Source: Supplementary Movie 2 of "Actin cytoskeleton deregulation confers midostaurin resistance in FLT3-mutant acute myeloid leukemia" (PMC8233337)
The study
The authors grew human FLT3-ITD acute myeloid leukemia cell lines in rising doses of the FLT3 inhibitor midostaurin to obtain resistant lines (MID-Res), and compared them with the sensitive parental lines (MID-Sens) in signalling, actin, stiffness and adhesion to stromal cells.

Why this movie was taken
It shows one adhesion force measurement by FluidFM, a microfluidic form of atomic force microscopy. MV4-11 MID-Res cells were co-cultured for 24 h in serum-free conditions on a layer of HS-5 human mesenchymal stromal cells. A hollow micropipette cantilever (4 µm aperture) approaches at 5 µm/s and presses on a leukemia cell (set point 3 nN), 300 mbar underpressure holds the cell at the aperture, and the cantilever is retracted at 5 µm/s. A companion movie shows MID-Sens cells. Single panel, transmitted light in greyscale on an inverted microscope, with no fluorescent marker; cell types are not labelled in the frames. Frame interval and scale are not given.

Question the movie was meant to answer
How does a resistant leukemia cell, and the stromal layer under it, behave when the cantilever pulls on the cell?

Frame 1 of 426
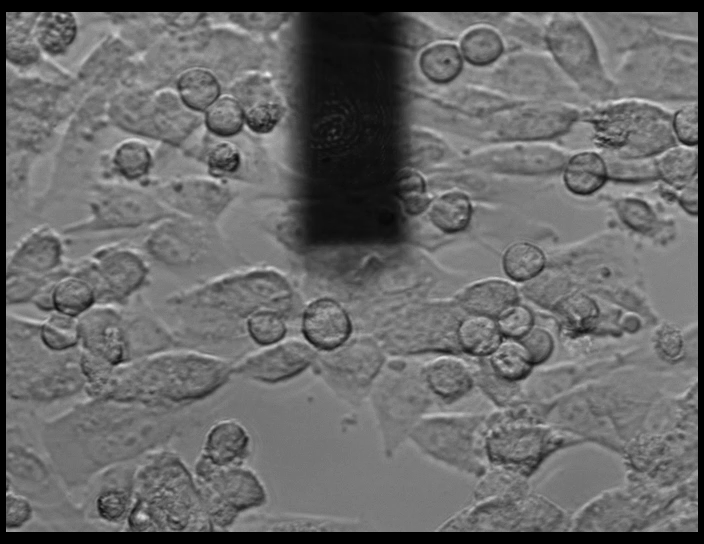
The film shows a small model of the bone marrow niche, in which leukemia cells sit on the stromal cells that shelter them. The flat, elongated, overlapping cells are almost certainly HS-5 stroma, spread on the dish by their own matrix adhesions with a few bare gaps between them. The compact, round, sharply outlined cells, single or in small clusters, are most likely midostaurin-resistant MV4-11 cells, although a few granular round bodies could be dying or detaching cells of either type.

In other work, leukemia blasts bind stroma through integrins such as VLA-4, which engages VCAM-1 and fibronectin, and through CD44, with CXCL12-CXCR4 signalling strengthening integrin binding. Such contact can protect blasts from drugs. Under load, these bonds work in series with the actin cortex and membrane of both partners, so pulling tests receptor bonds, cell stiffness and the stroma's own anchorage together.

At present the system appears unloaded. The cantilever's dark, soft-edged shadow lies over the layer, consistent with it hovering above the focal plane, and no neighbouring cell is visibly deformed or dragged. The leukemia cells keep a near-spherical outline, consistent with cortical tension dominating over spreading even after 24 h of co-culture. Roundness alone therefore does not tell how strongly they are attached.

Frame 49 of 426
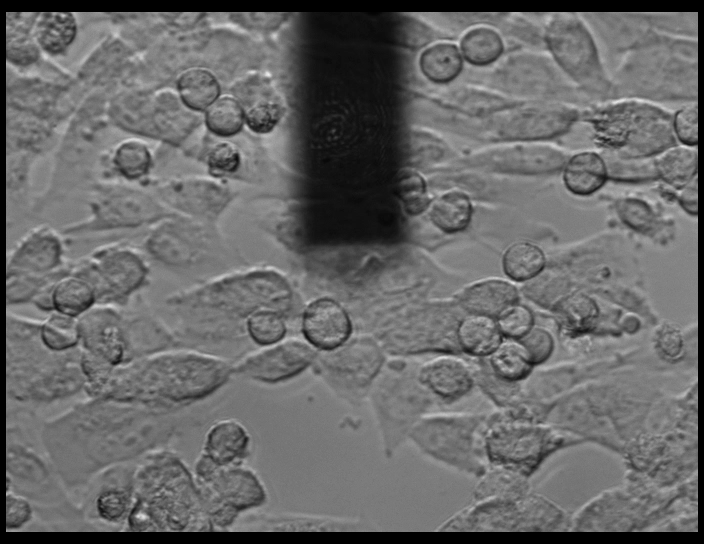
The co-culture stays essentially at rest, with no sign yet that any leukemia cell is carrying load. The putative MV4-11 cells keep their positions and round outlines, the tight cluster keeps its contacts, and the stromal margins around the bare gaps do not shift. The cantilever's shadow is equally steady, so this serves as an unloaded baseline: any later sudden displacement or stretching near the tip can be attributed to pulling rather than to ordinary crawling.

One granular, roundish cell just below the cluster does seem to change by itself, its outline going from nearly circular to slightly wider and more irregular. Because its neighbours do not move with it, this is probably local actomyosin activity in its cortex, such as small protrusions or blebs, though a slight tilt of the cell could look similar. The steady positions fit cells resting on or bound to stroma, but without force they cannot separate weak from strong adhesion.

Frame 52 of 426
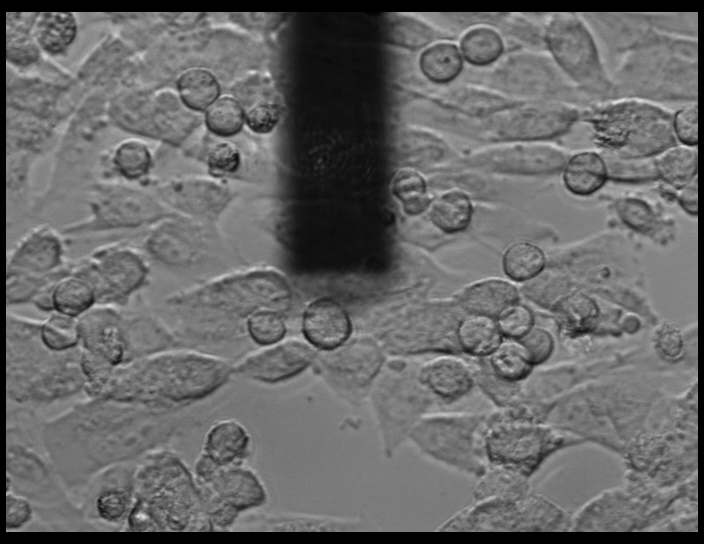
The leukemia cells and stroma still carry no visible load, even though the cantilever is now being steered sideways over them toward a large, round, probable MV4-11 cell. This cell sits alone apart from one smaller round neighbour, so it is the likely target, and pulling on it should test mainly its bonds to the stroma rather than to other blasts. It keeps its place and smooth outline as the tip's shadow closes in.

The two-lobed cell that was partly hidden at the cantilever's side is now uncovered, unmoved and undistorted, and the stromal edges beneath the path stay put. This supports the earlier reading that the cantilever travels above the layer without touching it. The cell's pinched shape could mean a late division or simply two touching cells; these frames cannot decide. The target's larger size may reflect a later cell-cycle stage, but ordinary size variation is just as possible.

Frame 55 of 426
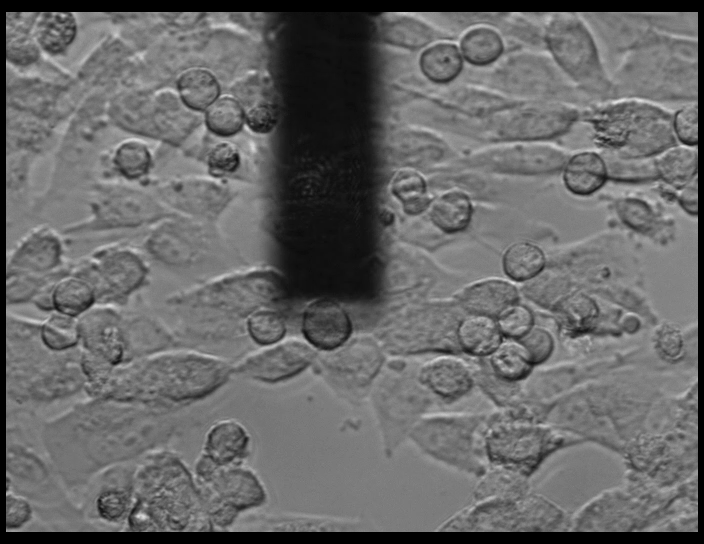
The large target cell, probably an MV4-11 blast, still appears to carry no load, although the cantilever's end has now advanced over its near rim. The cell neither slides nor widens: its outline stays round and in place, and its small round neighbour is equally still. Its darker look is the cantilever's shadow, not a change in the cell. Pressing hard enough to indent the cortex would probably broaden the cell, so firm contact seems unlikely yet, though a light touch on its upper surface could be missed from below.

The target appears to lie where several stromal cells meet, between a spindle-shaped cell and a flatter one. Its underside may therefore bind more than one HS-5 cell, and a pull could be shared between them. These stromal margins keep their shape too. Staying put while the cantilever moves through the nearby fluid fits an attached cell, but a weakly bound, settled cell could do the same.

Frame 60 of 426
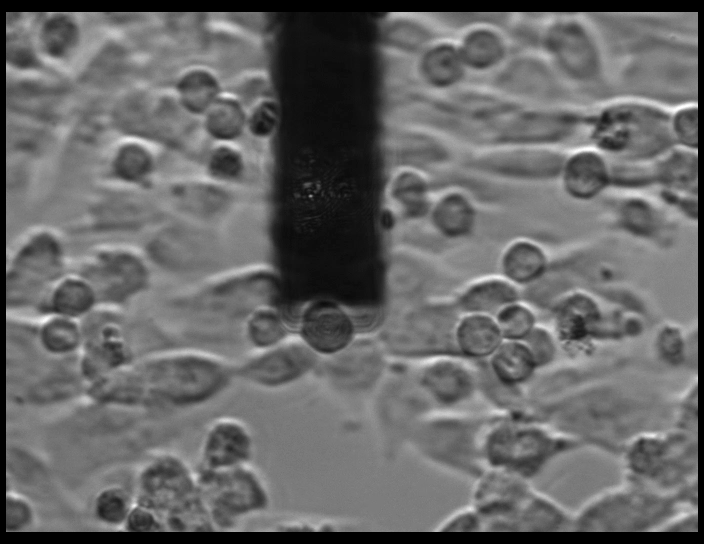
The target, probably an MV4-11 blast, still shows no response to force. It stays round and in place beside its smaller neighbour, while the stromal cells around it keep their positions. The sudden softening and darkening of every cell at once is a focus shift, probably upward toward the cantilever, so it should not be read as swelling, rounding or death.

The shift does reveal the layer's depth: the flat HS-5 cells lose most of their fine detail, while several round blasts, especially in the tight cluster, keep clear outlines. This fits blasts standing proud on thin, spread stroma, held by a limited basal contact that leaves the upper cortex free for the pipette.

Fringes from the cantilever's front edge now surround the target, so the tip probably covers more of the cell than the near rim I described earlier. The rings over the cell are probably optical; neither indentation nor suction can be inferred.

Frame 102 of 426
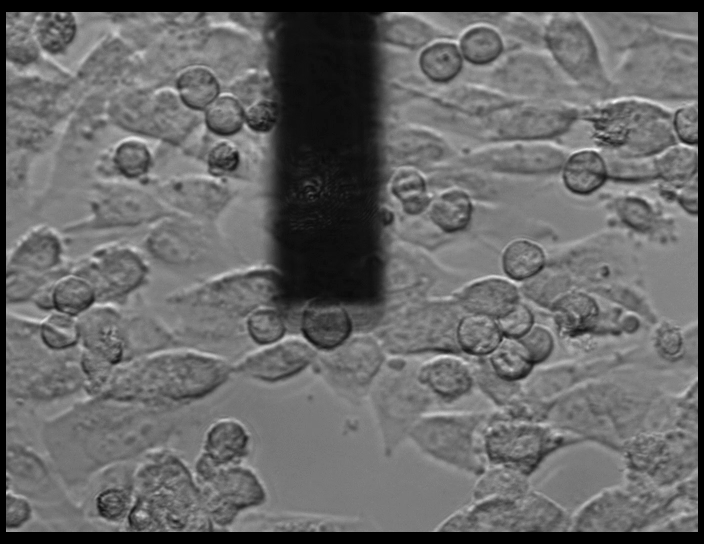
The target, probably an MV4-11 blast, still shows no sign of carrying load. Its outline stays round and it neither slides nor broadens against its small neighbour, so any contact from the cantilever must be too light to deform it visibly from below. The HS-5 cells gradually regain sharp margins and granular cytoplasm without moving, which confirms that their earlier softening was focus; the dark band now crossing the target could be the cantilever edge seen through it.

The clearer view strengthens the idea of shared anchorage: the target borders the tip of a spindle-shaped stromal cell and a thin, triangular one, both apparently unstrained. Their margins facing the bare gap are useful strain markers, since a firmly bonded blast should tug them when lifted, whereas a weak bond should let go first. Some cells elsewhere have ragged, granular edges, possibly blebs or retraction fibres from serum-free stress, but they were granular before the approach, so the cantilever is an unlikely cause.

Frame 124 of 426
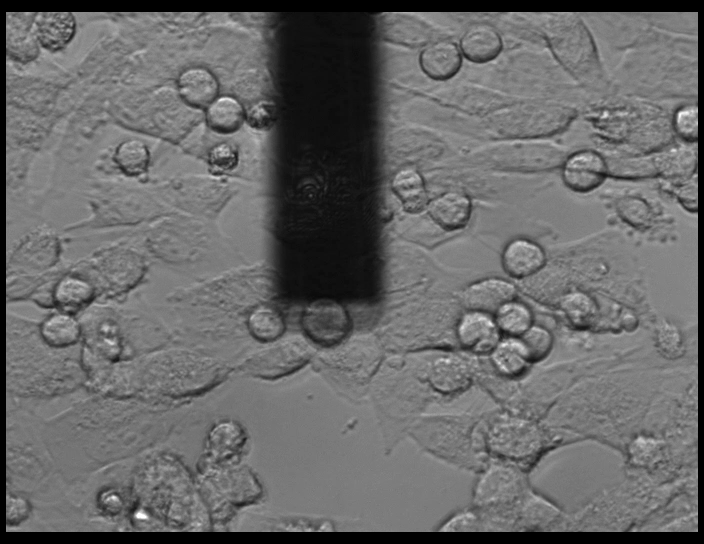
The target, probably an MV4-11 blast, still shows no response to load: it keeps its round outline, its place beside the smaller neighbour and its position against the spindle-shaped and triangular stromal cells. The margins facing the bare gap are also untugged, so there is no visible evidence of bonds being stretched. The round cells gradually gain brighter centres while the flat HS-5 cells fade, but this is another smooth focus change, with compact blasts bending light like small lenses, not activation or swelling.

The new focus brings out fine lines in the layer, including one running from the lone blast above the cluster toward a granular round cell. This could be the edge of a very thin stromal lamella, a retraction fibre or a membrane tether; transmitted light cannot tell. If it is stromal, HS-5 cells spread further than their thick bodies suggest, giving blasts more surface to bind.

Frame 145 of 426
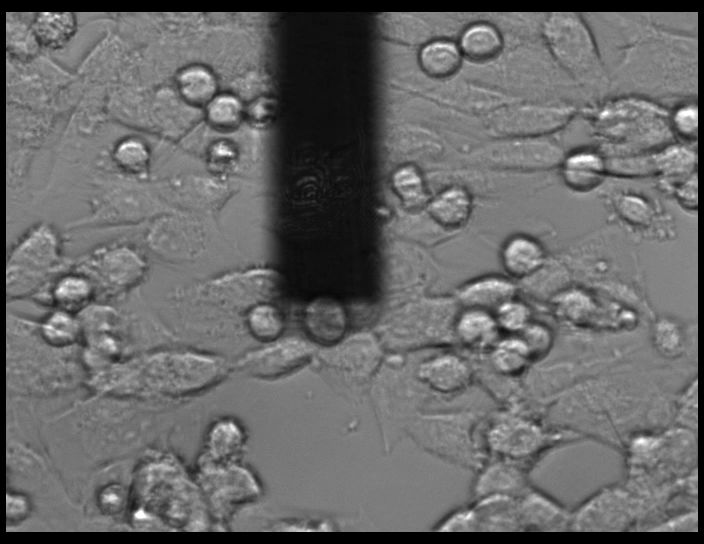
The target, probably an MV4-11 blast, is still not visibly being pulled. It keeps its place beside its small neighbour, and the spindle-shaped and triangular stromal cells below it keep their corners and their margin on the bare gap. Its outline becomes slightly narrower and more oval, the opposite of the broadening expected from firm pressing. The change is gradual and tracks the continuing focus drift, so it is probably optical, although a weak upward draw cannot be excluded.

The same drift gives the HS-5 cells thick, shaded margins and smooth oval centres, probably their nuclei, while the finest lines fade. The stroma therefore seems to have raised nuclear regions between very thin lamellae, and a blast probably meets a softer or firmer base depending on where it sits. One distant round blast lies across a long, thin process that stays visible through its outline, suggesting that blasts can rest on narrow stromal edges as well as on broad sheets, though overlap does not prove bonding.

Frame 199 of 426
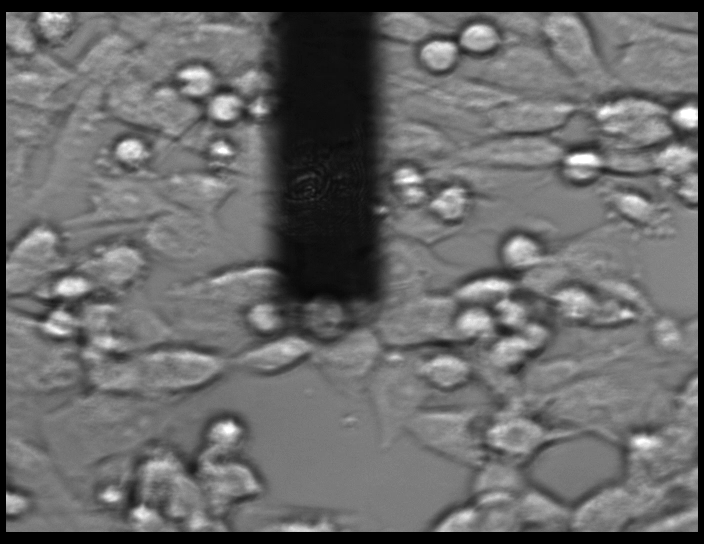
The target, probably an MV4-11 blast, still gives no visible sign of being pulled: it stays beside its small neighbour, and the spindle-shaped and triangular stromal cells keep their corners and free margins. The target's outline blurs and loses the oval shape noted earlier, while blasts far from the tip blur and brighten in their centres. All these changes level off together around the middle of the interval, so the earlier narrowing was most likely focus and not an upward draw. In this focus, light contact or the start of suction at its upper cortex could go unseen.

The line between the lone blast above the cluster and the granular cell fades in this focus, while a separate, angular lamella edge beside the granular cell stays visible. The two are therefore different structures. The HS-5 sheet probably ends at the angular edge, and the line is more likely a thin retraction fibre or membrane tether crossing the smooth area beyond it, although transmitted light cannot tell which cell made it.

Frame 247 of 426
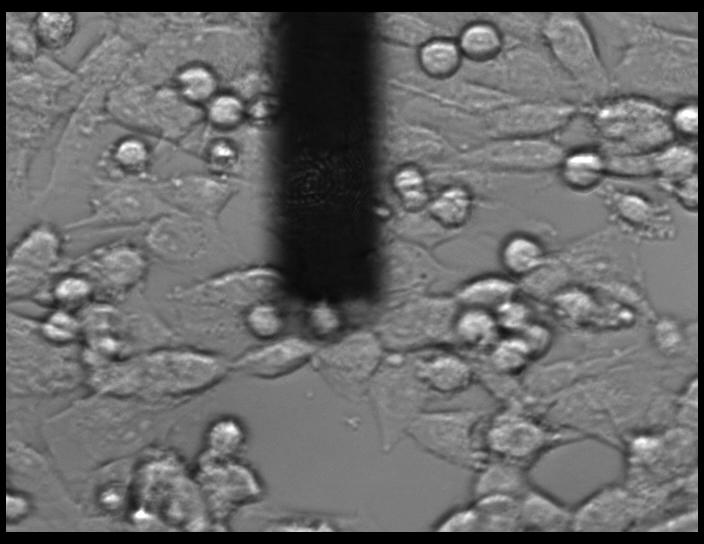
The target, probably an MV4-11 blast, now changes in a way that focus alone does not easily explain. Its wide, dim disc narrows to about half its width by around frame 240 and becomes a smaller, brighter, slightly upright body at the cantilever's end, while its small neighbour and distant blasts keep their widths. The first part overlaps a shared sharpening of all cells, but the narrowing continues after they have settled. Simple pressing should widen a cell, so suction has most likely begun to draw the cortex toward the aperture, which fits the usual order of press, pause and underpressure in this method [PMC3527581]. A nearer tip reshaping the light through the cell could add to the effect.

The stroma shows no answering strain. The spindle-shaped and triangular HS-5 cells keep their corners and free margins, so any force is either too small to reach them visibly or directed downward. There is no sign yet of lifting or bond rupture.

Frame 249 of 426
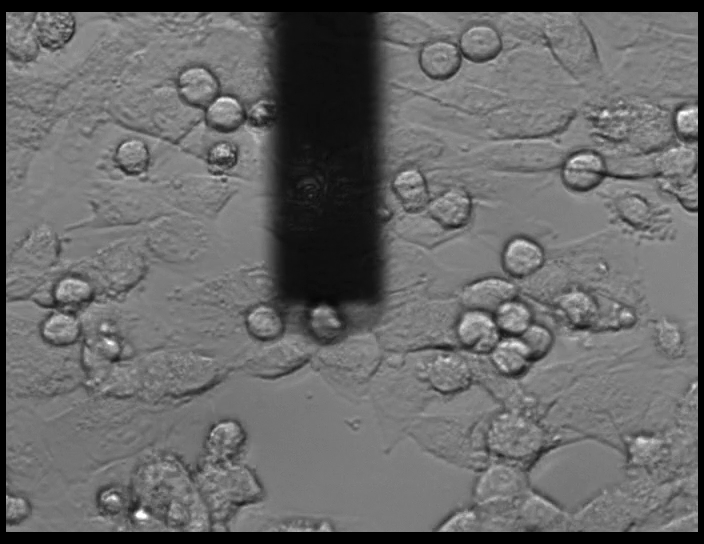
The target, probably an MV4-11 blast, is now clearly smaller, which supports suction acting on it. Every cell sharpens together over these few frames, so the gain in detail is a focus change. With its rim clear again, however, the target is only slightly wider than its small neighbour, whereas it was about a third wider when the cantilever arrived. The neighbour has kept its size, so the narrowing is probably real and not only optical. Part of the cell has most likely been drawn up toward the aperture, although the overlying cantilever, which also shades it unevenly, hides its upper surface.

The spindle-shaped and triangular HS-5 cells keep their places and their margins on the bare gap, so no lateral strain is reaching the stroma, and no lifting or detachment is seen. The distant blast crossed by a thin process now shows that line sharply within its own outline, supporting direct overlap with a narrow stromal extension, though not proving adhesion.

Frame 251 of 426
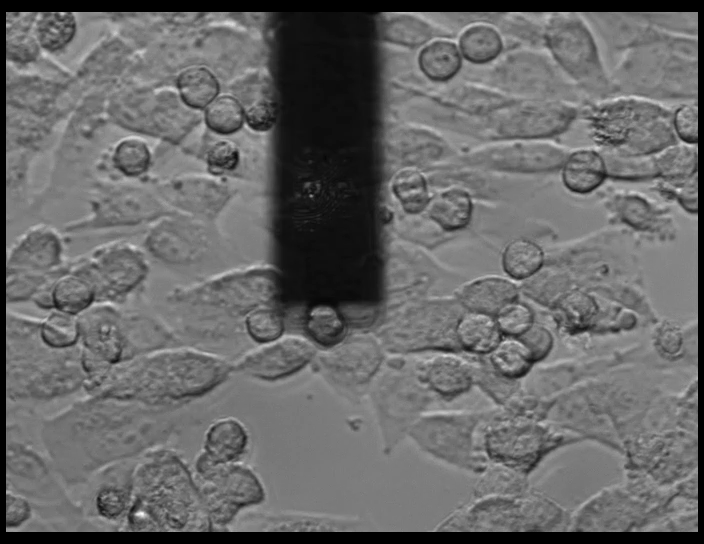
The target, probably an MV4-11 blast, keeps its reduced size, now about a fifth narrower than before the cantilever arrived, while its neighbour is unchanged. If it had shrunk evenly, it would have lost about half its volume, so it has more likely been drawn taller, with some of its cortex and cytoplasm pulled toward the aperture. This favours a sealed grip by suction. The focus climbs from the stromal layer toward the cell tops and the tip, and the target's rim is still about as sharp as its neighbour's, so there is no sign yet that it has been lifted.

The spindle-shaped and triangular HS-5 cells gain heavier outlines without shifting, so their anchorage shows no strain. The distant blast appears to overlap the narrow junction between a spindle-shaped stromal body and its extension, which makes its line more likely part of the stroma than a structure inside the blast. The oval cell above the tight cluster takes on the granular, flat look of the stroma, so it is probably HS-5 rather than a blast, placing that cluster against a stromal cell body.

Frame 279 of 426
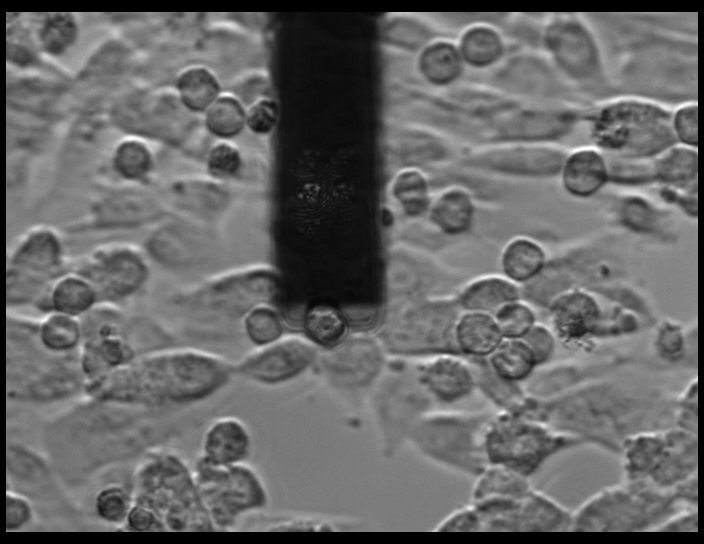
The target, probably an MV4-11 blast, is now probably starting to part from the stromal layer. Its small neighbour, the distant blasts and the HS-5 cells soften steadily, the neighbour losing about a third of its sharpness, while the target and the cantilever's front rim stay crisp. Before capture the target sharpened together with its neighbours, so this new difference suggests that it is held at the tip while the distance to the seated cells grows. A focus rise following the tip could give part of the same effect, and neither a stretched cell body nor a strand to the stroma is resolved.

Late in the interval a ring with a central spot appears inside the target's outline. It is probably the aperture seen through the cell, as expected if the blast is sealed against it.

The spindle-shaped stromal cell and the margin on the bare gap are not tugged sideways. Beside the tight cluster, a granular body keeps its ragged edge of small particles, which fits a blebbing, perhaps dying cell standing above the thin lamellae.

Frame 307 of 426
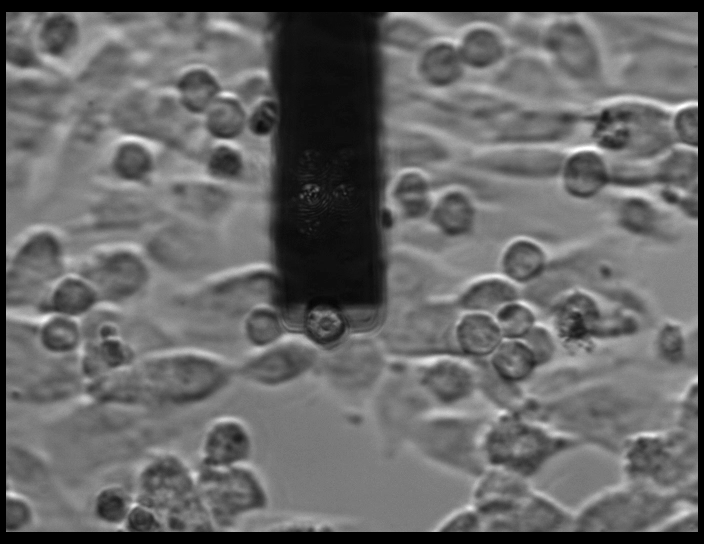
The target, probably an MV4-11 blast, behaves increasingly as part of the cantilever. The seated cells keep softening through the first half of the interval and then hold steady, as if the separating movement stops there. Over the same time the target's outline and tip stay as crisp as before, and its width does not change. The upward pull therefore produces no visible narrowing beyond that already caused by suction, although elongation along the line of sight would be hidden.

The inner ring becomes rounder, with a small central spot, and spans about two fifths of the cell. It is probably the 4 µm aperture seen through the blast, which would make the held cell roughly 10 µm wide.

The HS-5 cells near it show no sideways tug: the spindle-shaped cell keeps its tip and the bare-gap margin stays put. If the bonds gave way in this period, they did so without visibly dragging the stroma. Whether fine tethers still join the two cannot be seen, because the layer is out of focus.

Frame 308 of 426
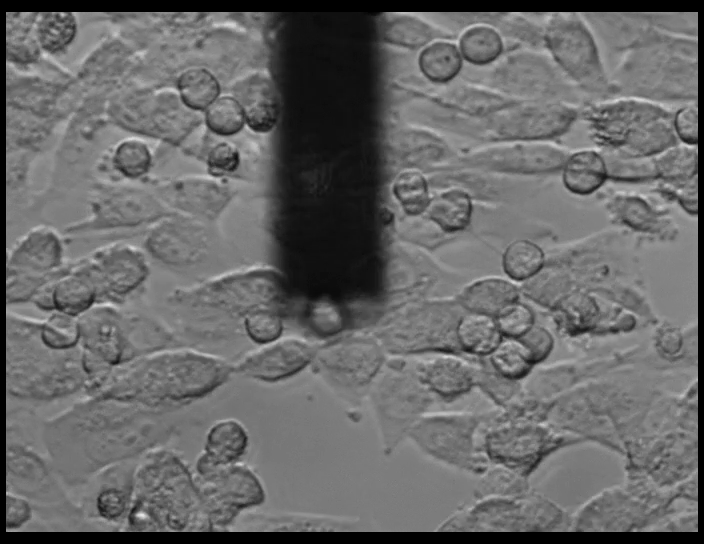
The target, probably an MV4-11 blast, now sits clearly higher than its small neighbour, so the cantilever most likely holds it above the stroma. Focus drops to the HS-5 layer in a single frame as the tip starts to move sideways. The neighbour, distant blasts and stromal lamellae sharpen, but the target becomes a blurred, bright body at the equally blurred tip, as seated blasts did earlier when focus lay beneath them. In similar focus before capture it was in step with its neighbour. The moment of bond rupture was not resolved, and fine tethers under the cell could still remain.

The spindle-shaped and thin triangular HS-5 cells lie where they did at similar focus before the pull, so it leaves no lasting sideways strain. The small neighbour stays seated and has edged only about a twentieth of its width away from the target, which could be a slight roll or ordinary crawling.

The line from the lone blast above the cluster is still a thin, straight strand ending near an angular cell, with smooth areas on both sides, so a retraction fibre or tether remains the likeliest reading.

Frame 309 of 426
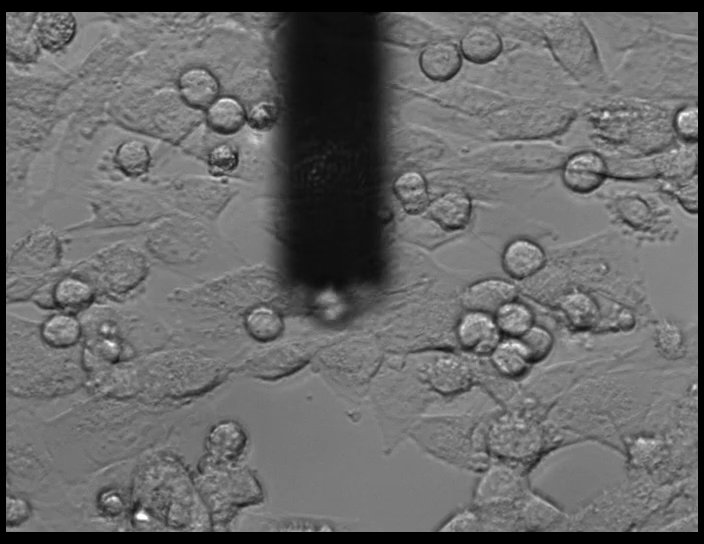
The target, probably an MV4-11 blast, now looks more clearly carried by the cantilever than seated on the stroma. It shifts with the tip by roughly a third of a blast diameter away from the bare gap, while its small neighbour and the tight cluster barely move. It also loses its remaining rim and becomes a blurred, two-lobed bright body, although the neighbour keeps a sharp edge. Suction through the aperture probably holds its cortex above the layer, but light shaped by the hollow tip could create part of this appearance, and the lobes need not be real deformation.

The spindle-shaped HS-5 cell and the margin on the bare gap do not follow, and no strand is resolved between blast and stroma. The main bonds have therefore probably already broken during the earlier slow separation, before this sideways move, though fine tethers under the shadow may still hold. The timing and force of rupture cannot be read here.

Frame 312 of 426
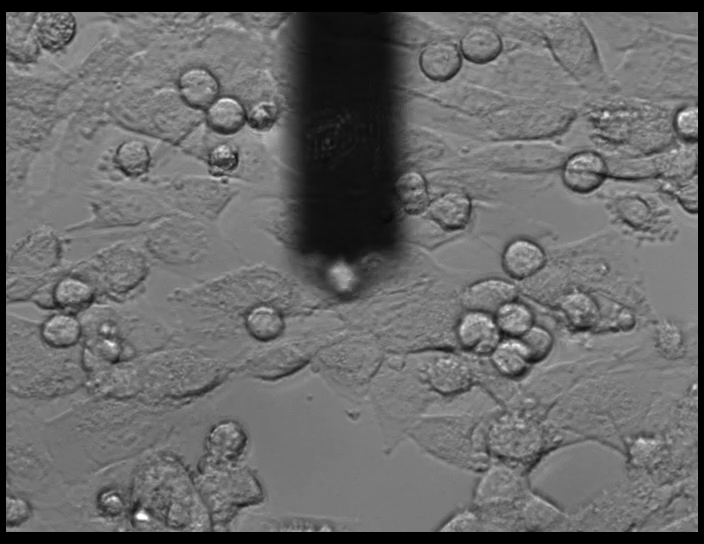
The target, probably an MV4-11 blast, has now almost certainly come off the stroma. The cantilever moves steadily away from the bare gap by most of a blast diameter, and the patch of HS-5 cells it uncovers holds no round cell, while the small neighbour stays seated. The bright body travels with the tip, and the same tip showed no such body before it reached the blast, so suction almost certainly still holds the cell. The two lobes merge into one compact shape within a frame, so they were probably optical.

The uncovered stroma looks intact: the spindle-shaped cell keeps its tip, thin edges cross the vacated site, and no hole or retracting margin appears. The separation therefore probably happened at the blast-stroma contact, through unbinding of receptors or breakage of membrane tethers, before the HS-5 cells' own matrix anchorage gave way. Small membrane fragments could remain unseen. Elastic stroma could also have stretched and recoiled earlier, so this intact end state does not show that the adhesion was weak.

